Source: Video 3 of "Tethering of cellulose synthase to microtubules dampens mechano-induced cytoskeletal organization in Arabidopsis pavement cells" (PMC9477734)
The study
The authors image cellulose synthase complexes (CSCs) and cortical microtubules in the cotyledon epidermis of Arabidopsis seedlings, and ask how the two relate to each other, to cell shape and to mechanical stress. Pavement cells have indenting (neck) and protruding (lobe) regions.

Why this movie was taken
It compares a mock-treated cell (DMSO, top row) with a cell treated with oryzalin, a microtubule-depolymerizing drug (ORYZ, bottom row). In the matching figure, cotyledons were 48 h after dissection from the seed coat and treated for 4 h (0.2% DMSO or 20 µM oryzalin). Left column: microtubules, mCHERRY-TUA5 (magenta). Middle: cellulose synthase, GFP-CESA3 (green). Right: computer-detected CSC spots, built up over time as a developing average projection, so this panel is processed data rather than raw images. Yellow lines are cell outlines. Spinning disk images, projected at the cell surface; 16 frames, 1 min apart, 0 to 15 min. Scale bar 10 µm.

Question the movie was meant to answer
How are CSCs distributed within the cell, and what tracks do they follow, with and without oryzalin treatment?

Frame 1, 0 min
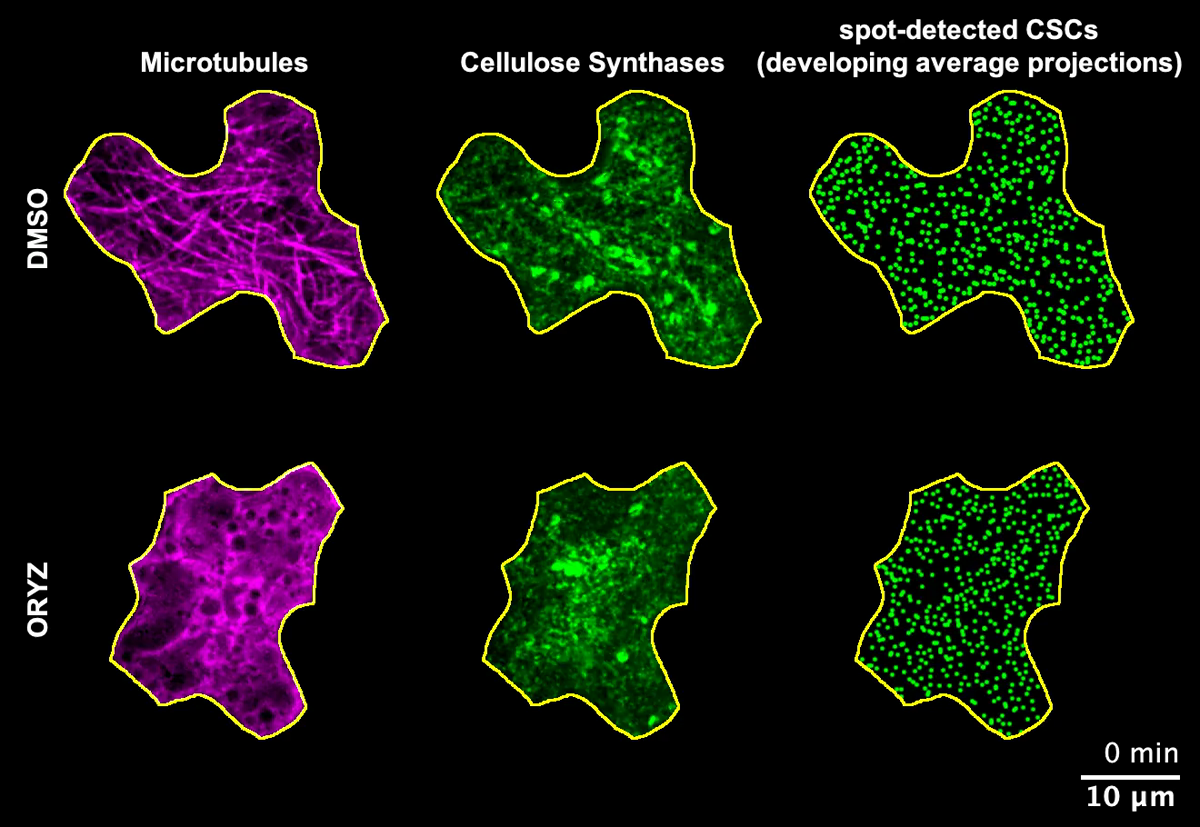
Each pavement cell is building its outer wall with cellulose synthase complexes (CSCs), plasma-membrane enzymes that spin out cellulose microfibrils. In other Arabidopsis tissues, Golgi-derived vesicles deliver CSCs to the membrane, preferentially beside cortical microtubules. There, polymerization pushes each complex forward at a few hundred nanometres per minute, while the linker CSI1/POM2 couples it to a microtubule. Microtubules therefore guide CSCs but do not power them, so removing the guide tests what else sets their distribution and paths.

In the mock-treated cell, TUA5 marks an intact cortical array, with long, crossing bundles running through the cell body and into the lobes. After oryzalin, tubulin is a diffuse cytoplasmic haze with no clear filaments, so the array has largely depolymerized. The haze outlines round, tubulin-free compartments, probably organelles or small vacuoles.

CESA3 persists in both cells as fine puncta, the likely membrane CSCs, and as larger bright bodies, probably Golgi, which cluster centrally in the treated cell. Detected CSCs are spread through necks and lobes of both cells at roughly similar density, so losing microtubules has not emptied the membrane of complexes. A single time point holds no tracks; at typical speeds, 15 minutes should draw paths several micrometres long.

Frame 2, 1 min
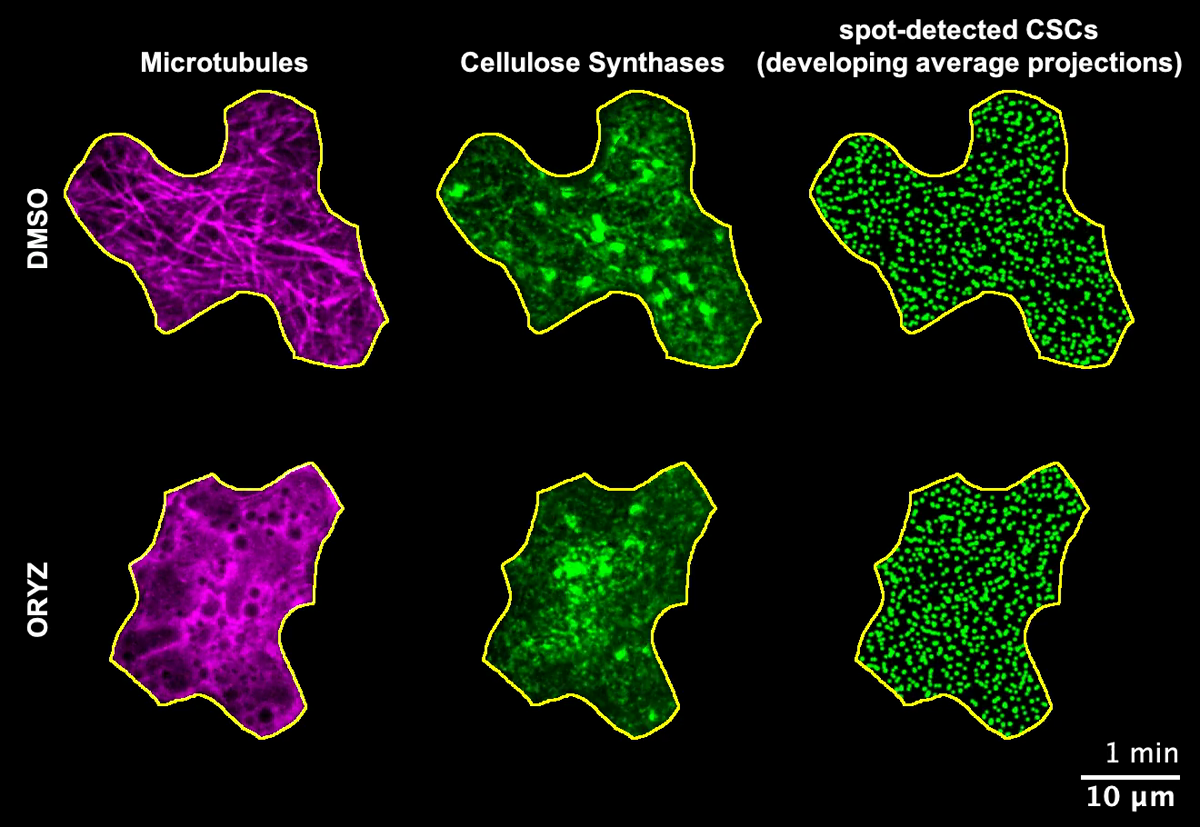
The mock-treated cell is remodelling its cortical array within a minute. The TUA5 bundle running toward the flank of one lobe looks thicker and brighter, and the finer filaments in that lobe have a changed pattern. Microtubule growth, shrinkage and bundling are fast enough to do this, though a slight focus shift could contribute. The oryzalin-treated cell forms no clear filaments; its tubulin haze persists around shifting round compartments, so the drug block is holding.

In the mock cell, the large CESA3 bodies are rearranged by micrometres, much too fast for synthesis-driven CSC movement. This fits Golgi carried by actin and myosin. The treated cell's central cluster shifts internally but stays put overall.

Detected CSC positions become denser in both cells because the projection now includes two time points, so this is not evidence of new secretion. A CSC would typically advance less than one plotted dot's width per minute, so the extra separate dots are mostly different detections, and tracks are still unresolved.

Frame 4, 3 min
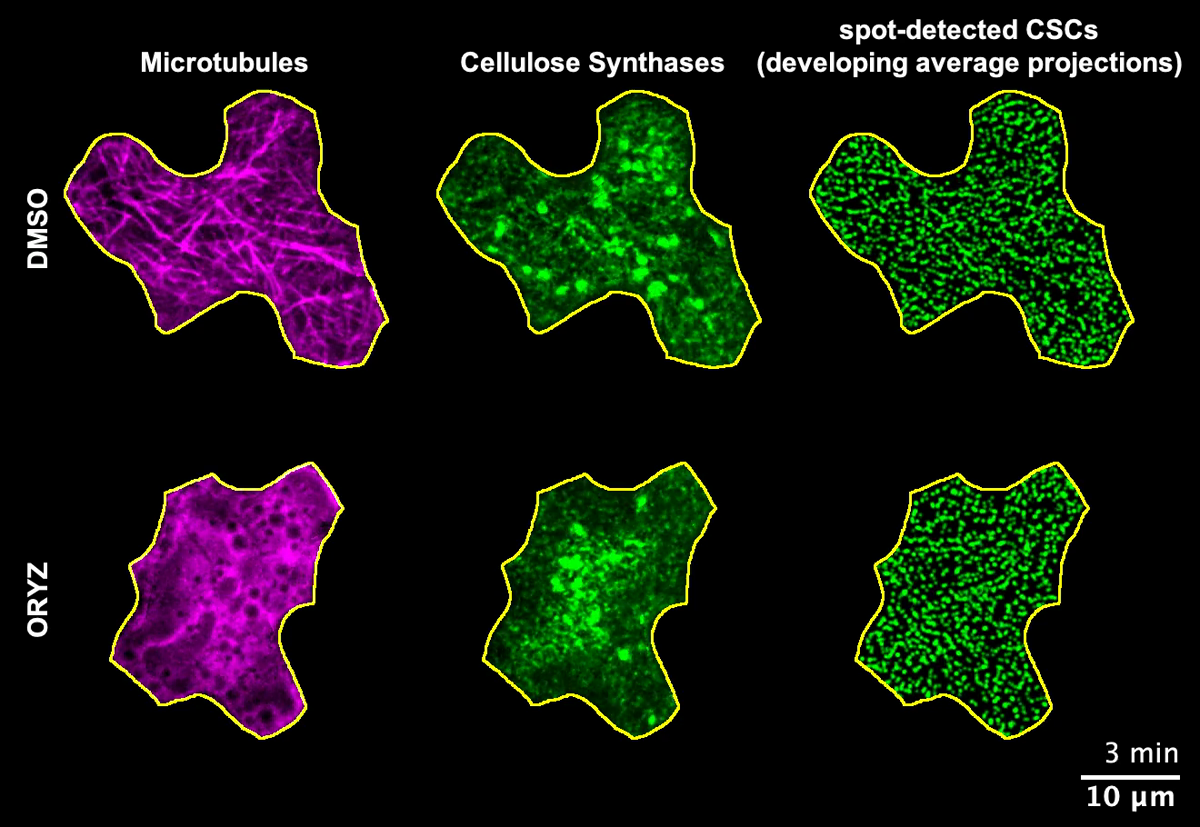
CSC detections that were separate dots at 1 min are merging into short dashes in both cells, many about a micrometre long. Synthesis-driven motion at a few hundred nanometres per minute would draw dashes of this size in 3 min, but complexes are packed at about one per square micrometre, and chance overlap of successive detections would make dashes nearly as long. The small excess over chance is similar in both cells, so CSCs may already be moving in an ordered way without a microtubule array. Nascent cellulose or existing wall texture might steer them, but longer tracks are needed.

The mock-treated cell keeps reorganizing its array: the thick bundle toward the lobe flank has begun to thin, while filaments at the lobe's base have become prominent. Its large CESA3 bodies, probably Golgi, now crowd into another lobe, covering about twice the area they did there at 1 min. In the treated cell, a tubulin streak near one edge has bent into a thick curve, more like cytoplasm squeezed between compartments than a surviving microtubule.

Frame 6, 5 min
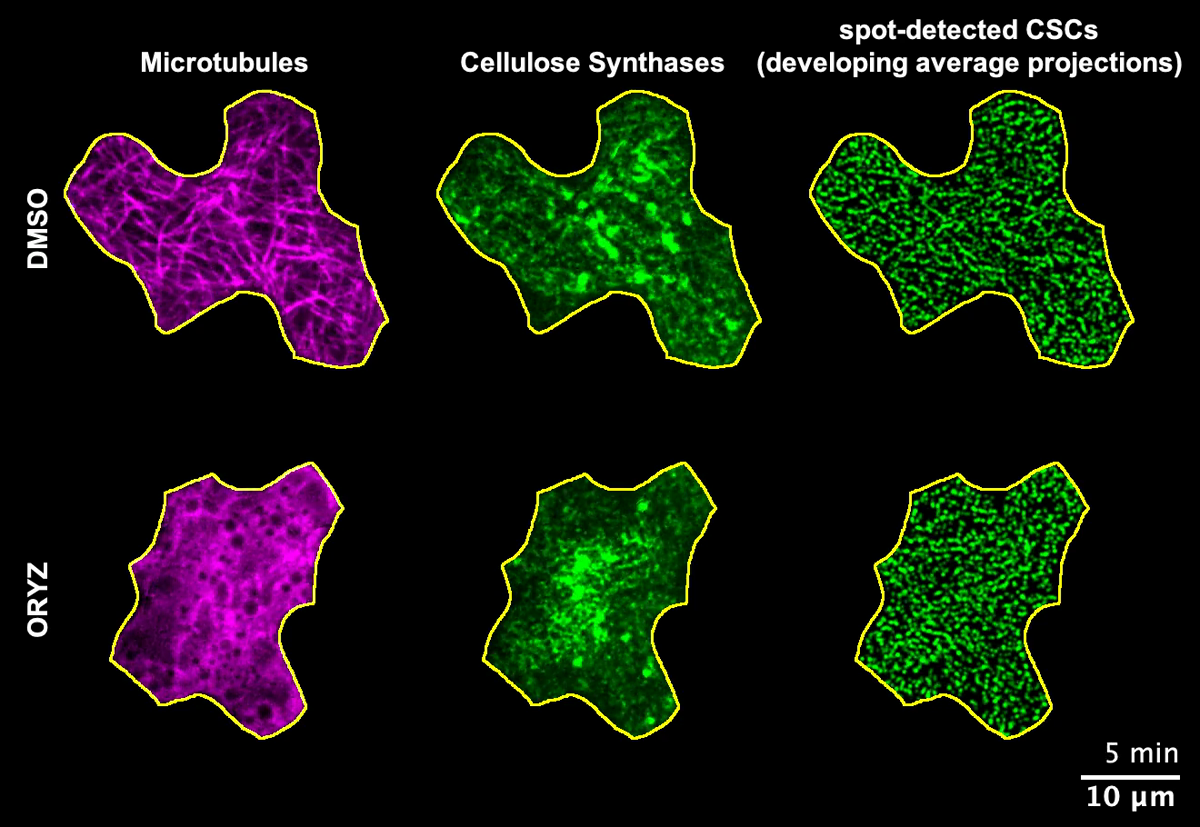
CSCs in the mock-treated cell are extending their paths: dashes in the central body and the lobes have joined into short lines, with neighbouring lines often sharing a direction. Dashes must lengthen as detections accumulate, but these are about a third longer than chance overlap would make them, which favours movement or reuse of the same routes. In the oryzalin-treated cell, detections also join into short rows, longer than chance by nearly as much and easiest to see on either side of the central CESA3 cluster, so ordered paths do not yet look lost.

The mock cell keeps remodelling its array. The long bundle toward one flank has broken into shorter parallel ones that no longer reach the edge, while microtubules fanning out from the neck at the lobe's base stand out. CSC paths sum several minutes, so they need not match the current array exactly. Its large CESA3 bodies have begun to leave the upper lobe after peaking there at 4 min, consistent with Golgi transport, though several remain.

In the treated cell, tubulin haze thins along one flank between 4 and 5 min, probably as a vacuole displaces cytoplasm, and the curved streak there vanishes without any filaments replacing it. This strengthens the view that it was cytoplasm.

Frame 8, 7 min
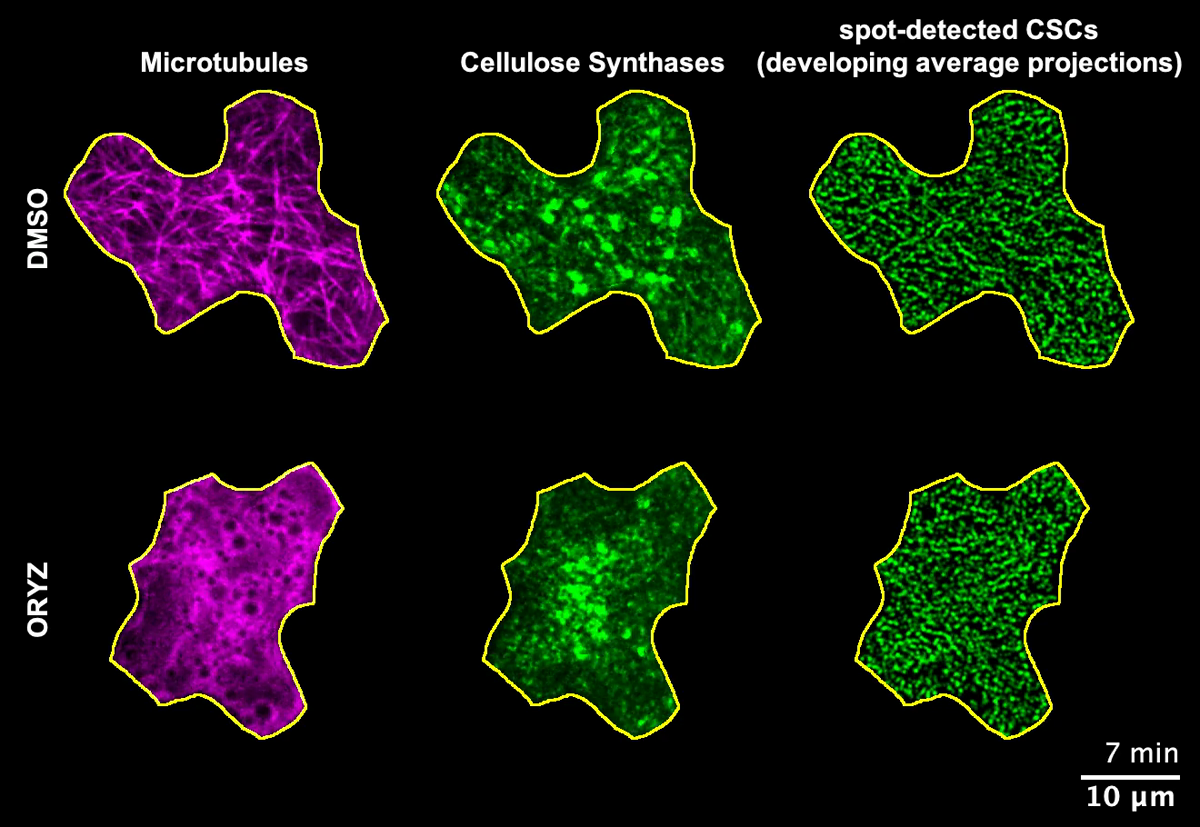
CSCs in the mock-treated cell are now drawing finer, more continuous paths, some several dashes long across the central body and into the lobes. Because the projection averages over time, positions occupied repeatedly stand out, so these lines could come from one complex advancing or several following the same route. CSCs in the oryzalin-treated cell also form more connected rows, though these remain shorter and more broken. Local alignment in both cells is now clearly above what chance overlap would give, and stronger in the mock cell. This strengthens the case for some directed movement without a microtubule array, but does not identify what guides it.

The mock cell reorganizes its array again: the short thick bundles in the lower lobe give way to longer, thinner filaments running into it, leaving a microtubule-poor patch near its base. Its large CESA3 bodies, probably Golgi, become rounder and spread into the left-hand body, while the treated cell's cluster stays central.

Tubulin haze stays thin along one flank of the treated cell, where a vacuole probably still presses against the cortex. Detected CSCs persist there, as expected for complexes in the membrane.

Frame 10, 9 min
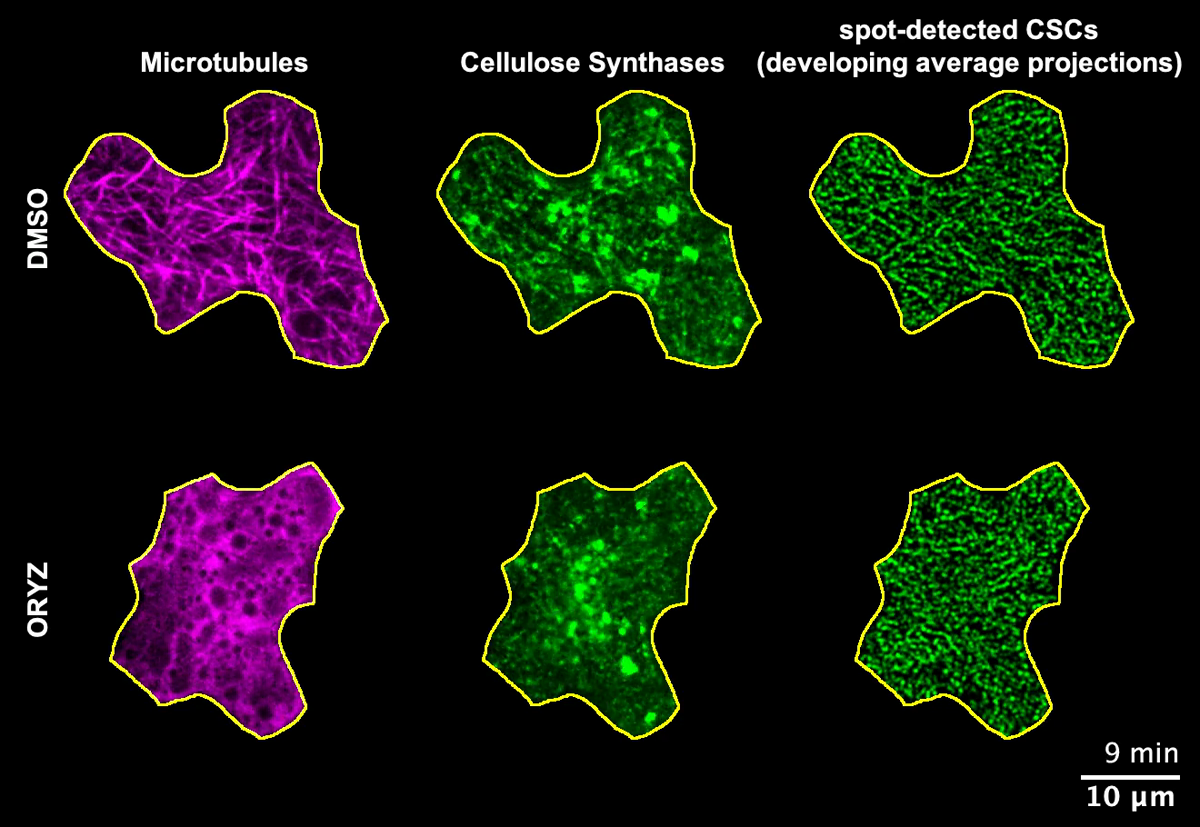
CSCs in both cells keep extending their paths. In the mock-treated cell, lines through the central body are finer and more continuous. In the oryzalin-treated cell, central detections increasingly join into short, locally aligned rows, still with no filaments in the tubulin channel. The persistence of this order makes chance merging less likely and points to steering that does not need an intact array, perhaps by the wall or nascent cellulose.

In the mock cell, TUA5 bundles in the left-hand body and lobe become more prominent, while the pattern in the lower lobe breaks into curved strands around dark spaces. The microtubule-poor patch noted there is now a sharply rimmed oval, so it is probably an organelle or vacuole pressed against the cortex rather than simply local microtubule loss; a slightly deeper focus could sharpen it.

In the treated cell, tubulin-free compartments also become more distinct. Its CESA3 cluster loosens, with large bodies, probably Golgi, now appearing toward the lower lobe, so organelle movement continues without microtubules, consistent with actin-based transport.

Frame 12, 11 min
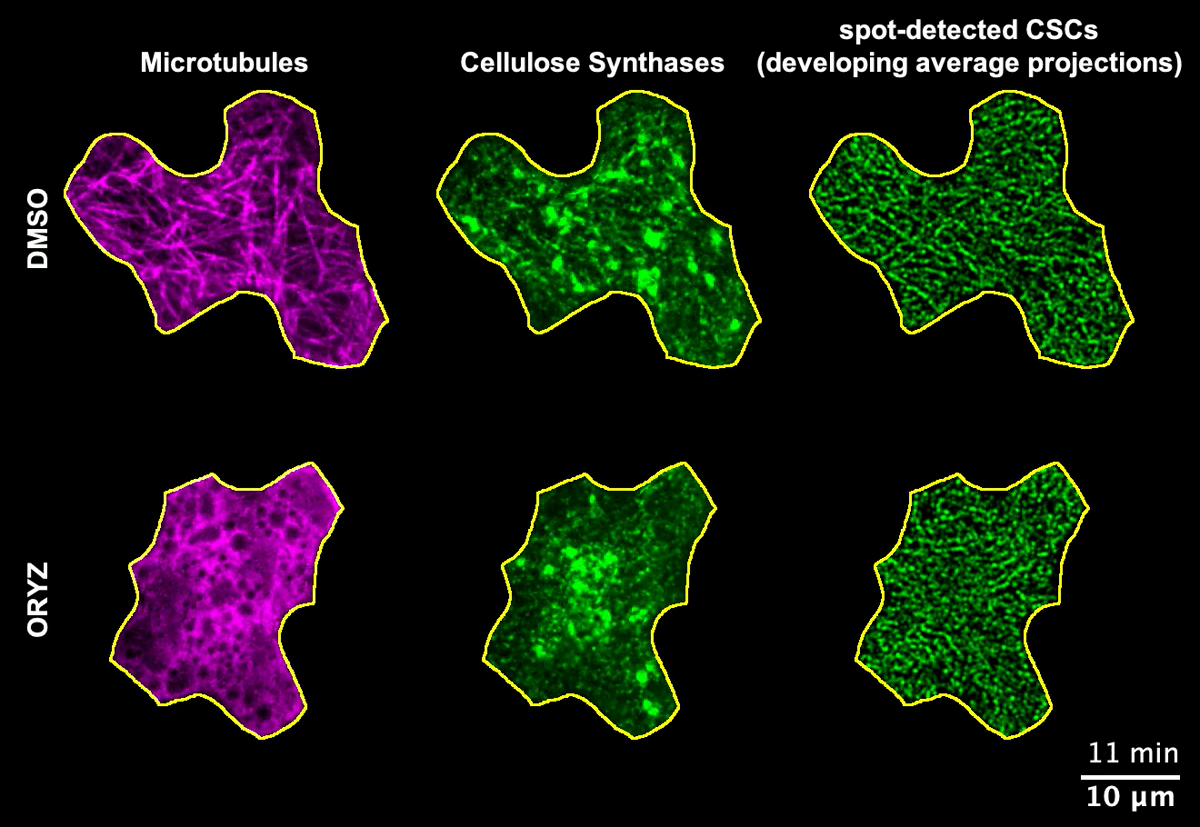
CSCs in both cells are mostly retracing or extending established routes: their lines sharpen slightly while the overall pattern barely changes. In the mock-treated cell they still form long diagonal files through the left-hand body, and in the oryzalin-treated cell short aligned rows persist without filaments. Random new detections should gradually blur these lines, although each added minute now weighs little in the average, so this is only modest support for confined paths.

The mock cell's lower lobe is changing. The rimmed oval is still sharp at 10 min; by 11 min its rim is less crisp and straight TUA5 filaments cross beside it, but the patch stays poor in microtubules. This fits an organelle or vacuole beginning to withdraw from the cortex, though a small focus change could also soften the rim. The bundles at the lobe's base have faded meanwhile.

In the treated cell, large CESA3 bodies, probably Golgi, regather centrally while several occupy the lower lobe. The cluster's loosening at 9 min was therefore a fluctuation rather than lasting dispersal.

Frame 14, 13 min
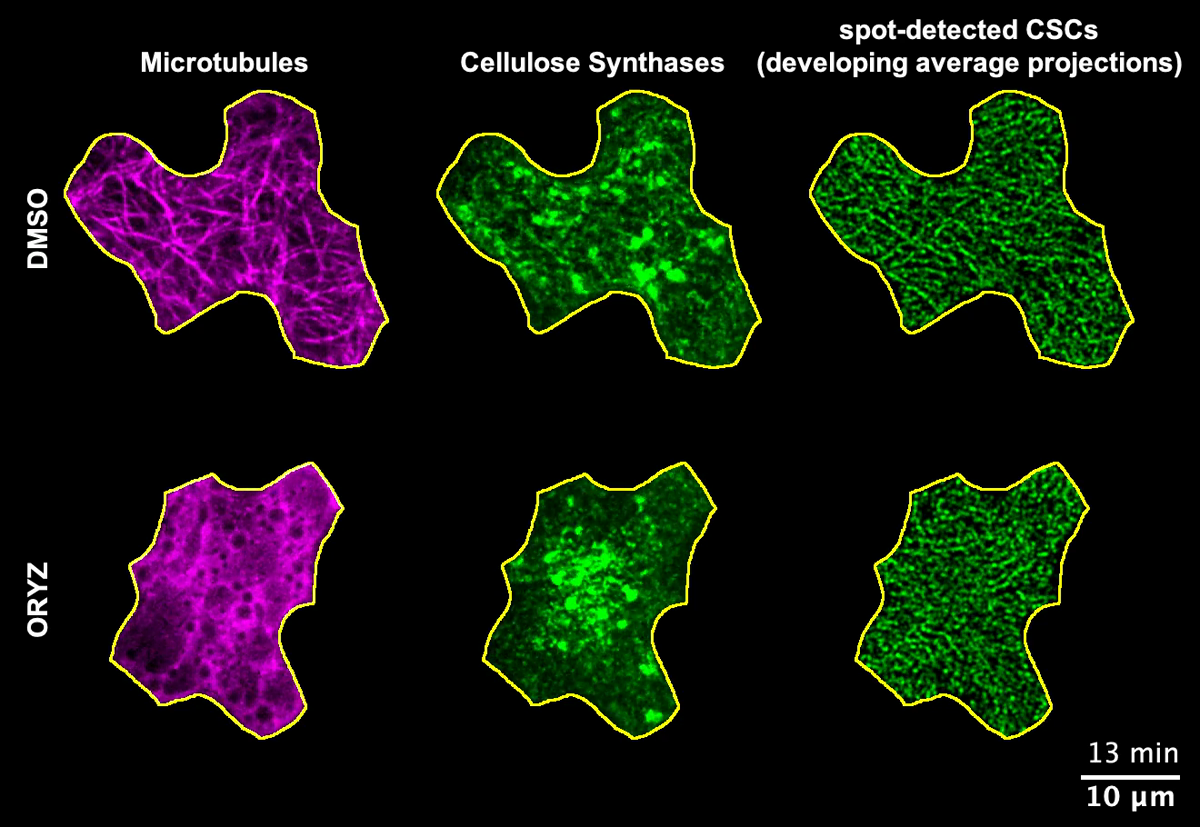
CSCs keep to their established paths while the mock-treated cell's microtubule array changes around them. By 13 min TUA5 in the lower lobe forms curved filaments running largely across it, including over the dark oval that was still there at 11 min. Such quick filling fits an organelle or vacuole withdrawing from the cortex, or focus returning to it, better than wholesale regrowth of the array. Bundles in the left-hand body stand out singly between wider dark gaps. The accumulated CSC lines barely shift. At typical speeds a complex would advance only about half a micrometre to a micrometre in this time, and the average is weighted toward earlier minutes, so this does not show that CSCs ignore the new array.

In the oryzalin-treated cell, the short rows also persist, still without filaments. The tubulin-poor region in the lower left lobe darkens further, probably as a vacuole presses closer to the cortex, yet detected CSC density there holds.

The large CESA3 bodies, probably Golgi, pack more tightly at the treated cell's centre, while a few stay in its lower lobe. The mock cell's gather near the neck, so organelle transport continues in both.

